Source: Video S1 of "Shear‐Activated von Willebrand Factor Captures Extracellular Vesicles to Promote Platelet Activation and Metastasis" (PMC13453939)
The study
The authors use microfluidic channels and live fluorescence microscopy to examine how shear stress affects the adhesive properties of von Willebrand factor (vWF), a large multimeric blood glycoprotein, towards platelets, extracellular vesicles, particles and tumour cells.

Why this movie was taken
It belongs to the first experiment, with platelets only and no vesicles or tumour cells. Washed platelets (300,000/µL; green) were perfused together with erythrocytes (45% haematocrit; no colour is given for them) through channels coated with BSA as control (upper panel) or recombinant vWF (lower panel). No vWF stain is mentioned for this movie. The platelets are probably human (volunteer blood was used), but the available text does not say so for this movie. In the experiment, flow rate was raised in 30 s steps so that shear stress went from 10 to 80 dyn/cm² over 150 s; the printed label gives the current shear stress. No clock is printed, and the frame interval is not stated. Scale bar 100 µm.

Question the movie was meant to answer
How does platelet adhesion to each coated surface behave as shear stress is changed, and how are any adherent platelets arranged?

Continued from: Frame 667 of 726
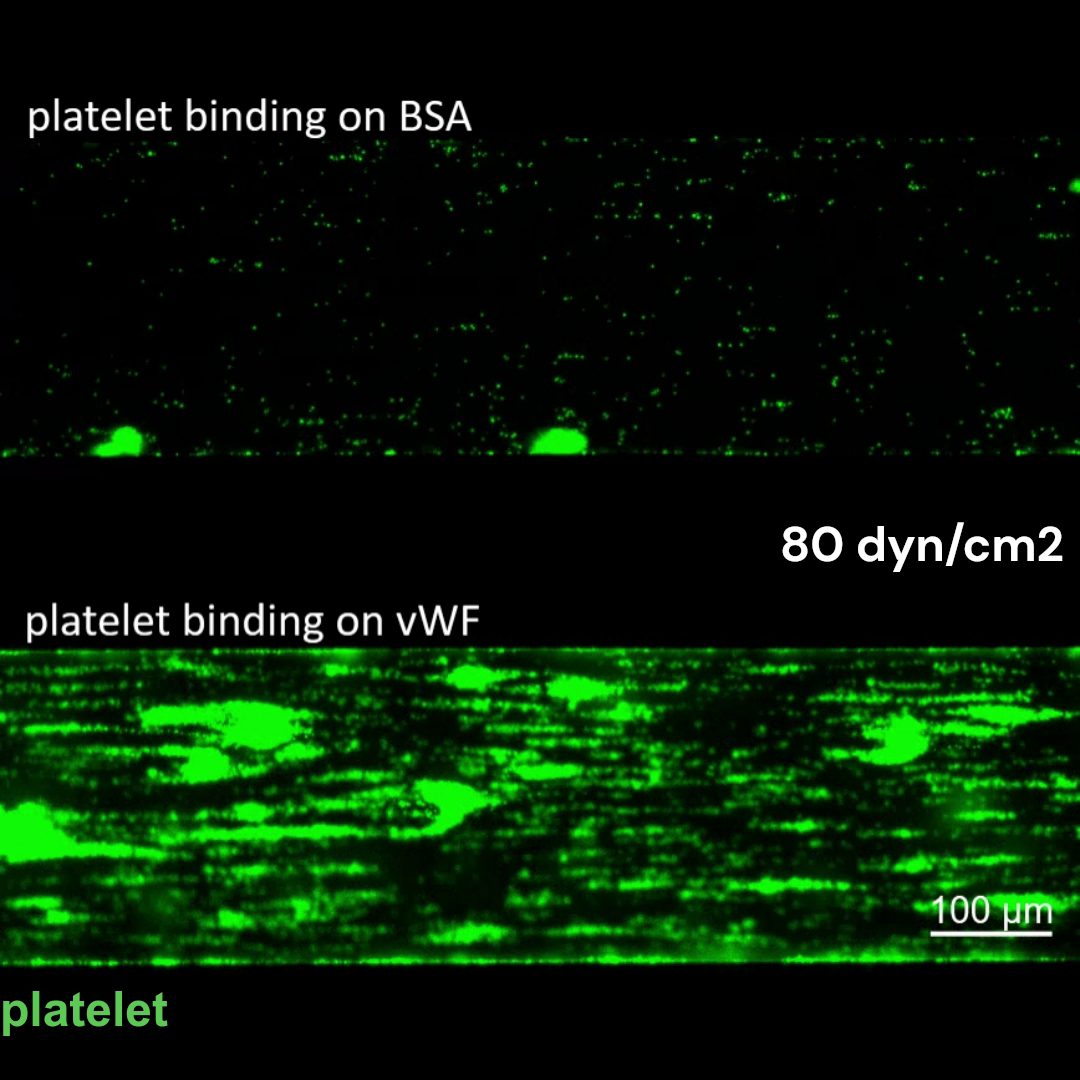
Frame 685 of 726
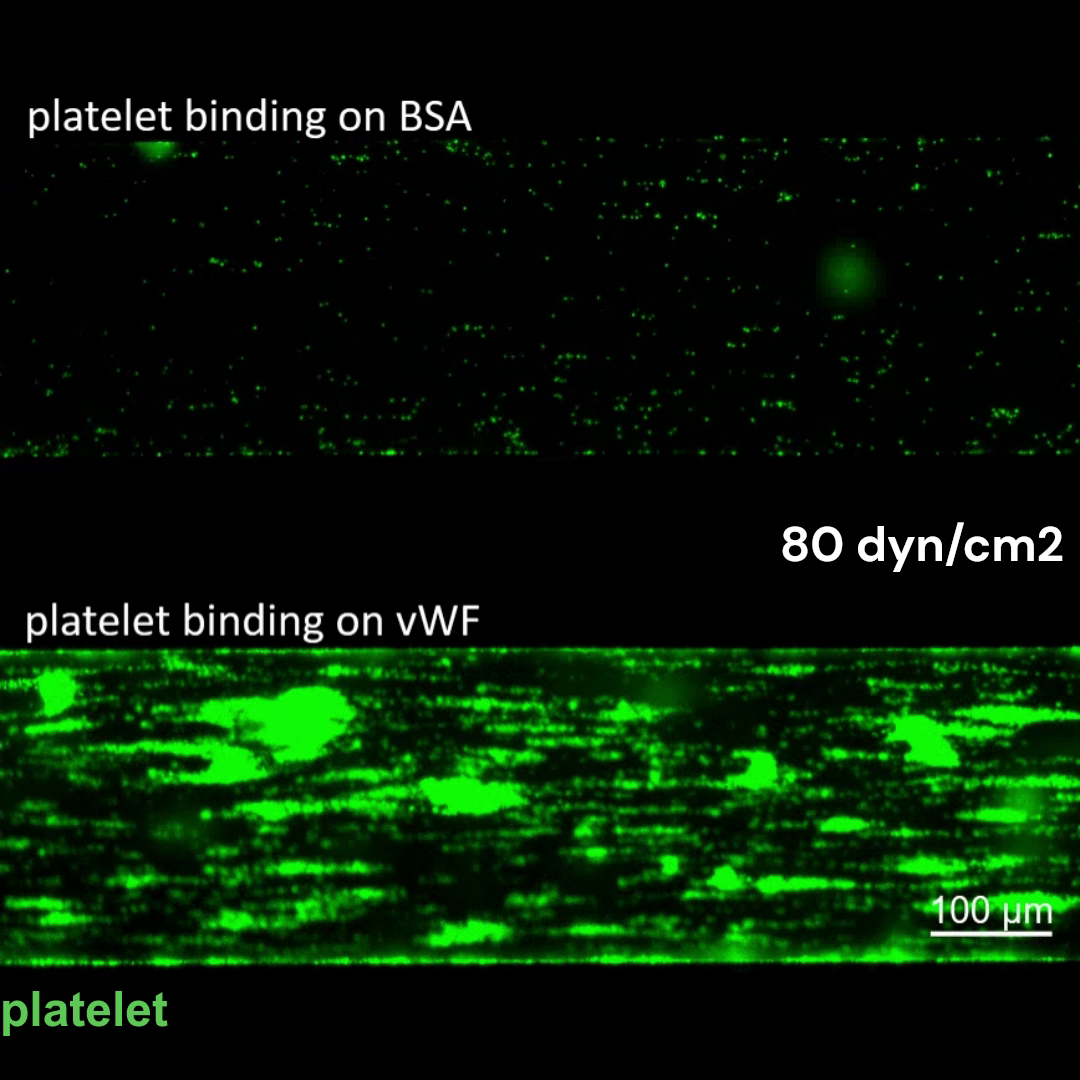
Platelet aggregates on vWF remain caught in cycles of loading, failure and re-arrest at 80 dyn/cm². A large mass creeps in from upstream, then is gone within about 1.2 s if the movie spans 150 s, together with its tail and much of the thick string beyond. The aggregate at that string's downstream end shifts slightly and becomes compact but stays, so failure probably passed along linked platelets and stopped at stronger attachments.

Nearby, another large aggregate barely moves, then slips abruptly: its trailing end advances about 50 µm, more than its leading end, so it shortens and thickens. Its rear anchors probably failed while the front held, although an arriving aggregate may have added bulk. Two side-wall aggregates, one creeping first, vanish as another arrives upstream. Many thin strings stay.

On BSA, the side-wall aggregates leave and blurred masses appear in different places, probably carried above the surface, while most single platelets remain.

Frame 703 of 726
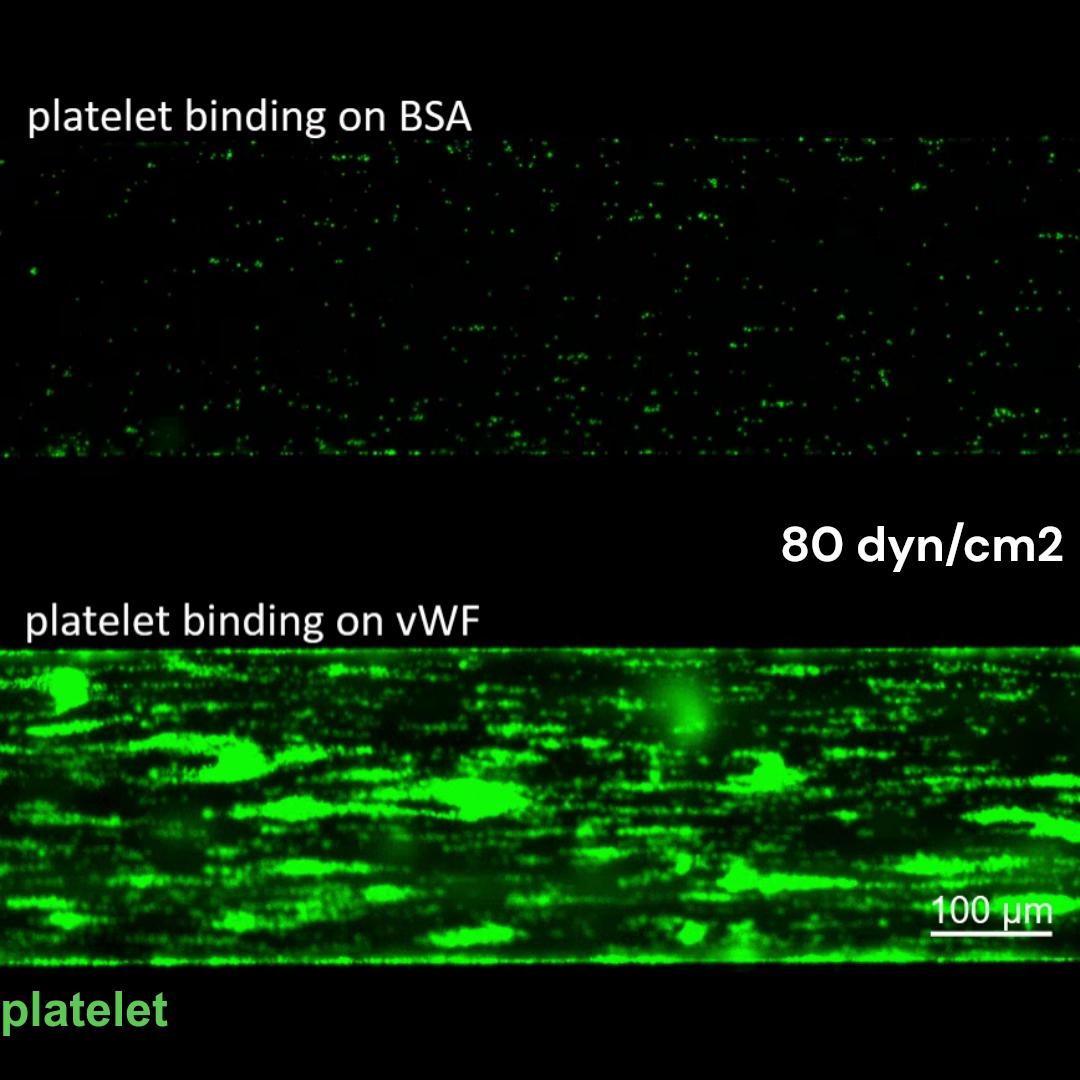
Platelet aggregates on vWF keep failing at 80 dyn/cm², but their loss feeds aggregates farther along. The large upstream mass goes first, within about 1.2 s if the movie spans 150 s, leaving a thinned patch, although the aggregate beside it holds. Over the same interval, an aggregate downstream in roughly the same lane joins a neighbouring thick string as a branched mass, and hazy material appears between the two sites. Released platelets may have struck or been recaptured there, though the downstream aggregate could have slipped into the string independently.

That branched mass creeps roughly 15 µm, then vanishes with most of its string. Joining probably increased drag and coupled the string to it through αIIbβ3 bridges, so they failed together.

On another string, a compact lump collects at the downstream end and is then drawn out along the flow without letting go. Many thin strings persist. On BSA, aggregates appear and leave without growing locally, and most single platelets remain.

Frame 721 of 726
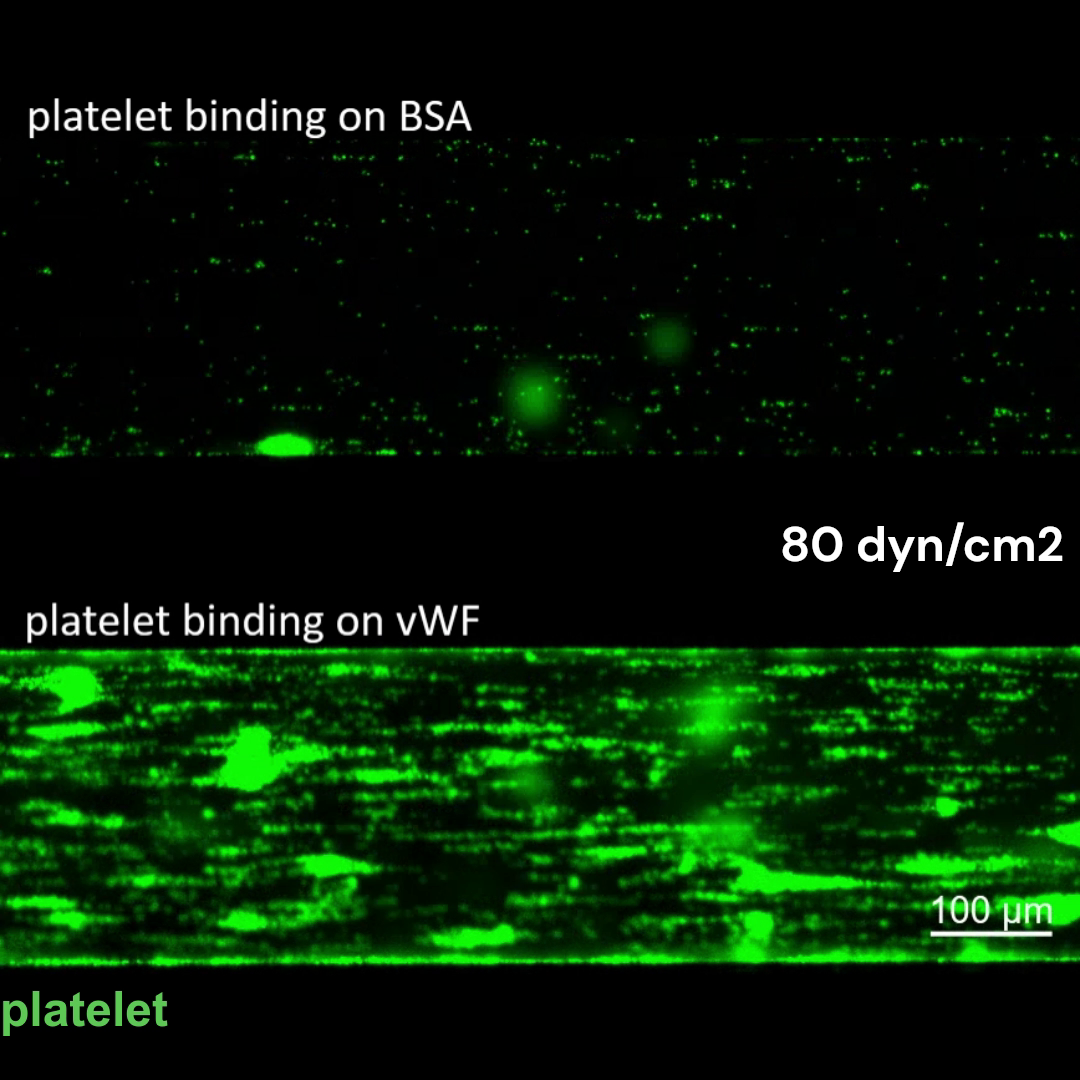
Platelet aggregates on vWF hold, then fail together, as before at a printed 80 dyn/cm². The big mid-channel mass barely changes for about half the interval. Then, in one image step, the thick string and lump feeding into it from upstream leave their place, and the mass becomes about 180 µm long, with its leading end roughly 65 µm farther downstream as a second lump and a hazy mass nearby. Platelets torn from the string were probably carried into or past the mass. In the next image, about 1.2 s later if the movie spans 150 s, the mass is gone, along with the aggregate downstream of it. Added bulk or partial slippage probably overloaded the remaining bonds; collision or shared αIIbβ3 bridges could explain the linked losses.

The neighbouring aggregate upstream loses its trailing strand and becomes compact but stays, so some anchors still resist. Thin strings persist through the cleared area, again linking failure to bulk.

On BSA, a large aggregate appears at the side wall and blurred ones above the surface, without local growth. Nearly half of the single platelets keep their places. Near the end, vWF still carries far more platelets, arranged in flow-aligned strings.

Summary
Immobilised vWF captures flowing platelets, probably through stretched, exposed A1 domains binding GPIbα, with αIIbβ3 then securing arrest and platelet-platelet bonding. Times assume the movie spans 150 s; a new image appears only every 1.2 s or so.

Platelets first settled sparsely on both surfaces, more on BSA, where many crept or were replaced, while most on vWF filled in slowly and held. Platelet turnover then jumped on both surfaces together at about 40, 80 and 119 s (frames 193-199, 385 and 577), not at the first three label changes (30, 60 and 90 s) and just before the last (120 s). After the first jump, platelets on vWF roughly tripled in 15 s and lined up in flow-aligned rows (frame 271). After the second, strings thickened about twice as fast and large aggregates appeared (frame 427). At the third, patches began tearing out (frame 583), and platelet signal on vWF fell by about a third within 12 s, then roughly levelled. Aggregates repeatedly loaded, slipped, re-arrested or vanished, while thin strings largely persisted. BSA platelets plateaued, built no strings, and lost about a quarter late on; large aggregates there mostly passed through.

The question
Partly answered. The arrangement is clear: platelets on vWF form flow-aligned strings, then large aggregates, whereas on BSA they remain mostly single (frames 271, 361 and 583). Accumulation on vWF rose until about 120 s, then fell back but stayed far above BSA. Adhesion therefore depended on the coating. Both channels changing together suggests real flow steps at 40, 80 and 119 s, which would tie vWF capture, and later loss, to rising shear. The printed labels do not match these steps, and in the companion movie turnover also jumps out of step with the labels, so the shear at each stage is uncertain and recording breaks cannot be excluded. Exposure time and delivery also rose, and shear was never lowered.

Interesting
1. Capture on vWF surged just after both surfaces became more mobile, about 10 s after the 20 dyn/cm² label. I am confident of the timing, less sure that flow rose then. With platelet activation blocked, others found that immobilised vWF alone held fewer platelets at high shear, and that soluble vWF restored adhesion and gave platelet-decorated strings within seconds (PMC7488753). No soluble vWF is mentioned here, so platelet-released vWF may help. Test: log flow with each image, label vWF, and block A1, αIIbβ3 or vWF release separately.

2. Bulky aggregates fail in connected groups while thin strings survive, suggesting that platelet-platelet bonds outlast surface attachments and that size sets drag. Simulations also give large vWF-platelet aggregates a lift away from the wall (PMC12687593). The pattern recurs, so I am fairly confident; the failing bond is unknown. Test: measure aggregate height and lifetime at fixed shear, image labelled vWF beneath, and partially block αIIbβ3.

3. Large aggregates cross the BSA field from about 98 s (frame 475), repeatedly from about 107 s, without local growth. They may form upstream or in flowing blood, possibly using platelet-released vWF; some aggregates on vWF could also be arrivals. I am confident of non-local origin, not of source. Test: image the inlet and tubing, sample the inflow, and compare vWF-deficient platelets.

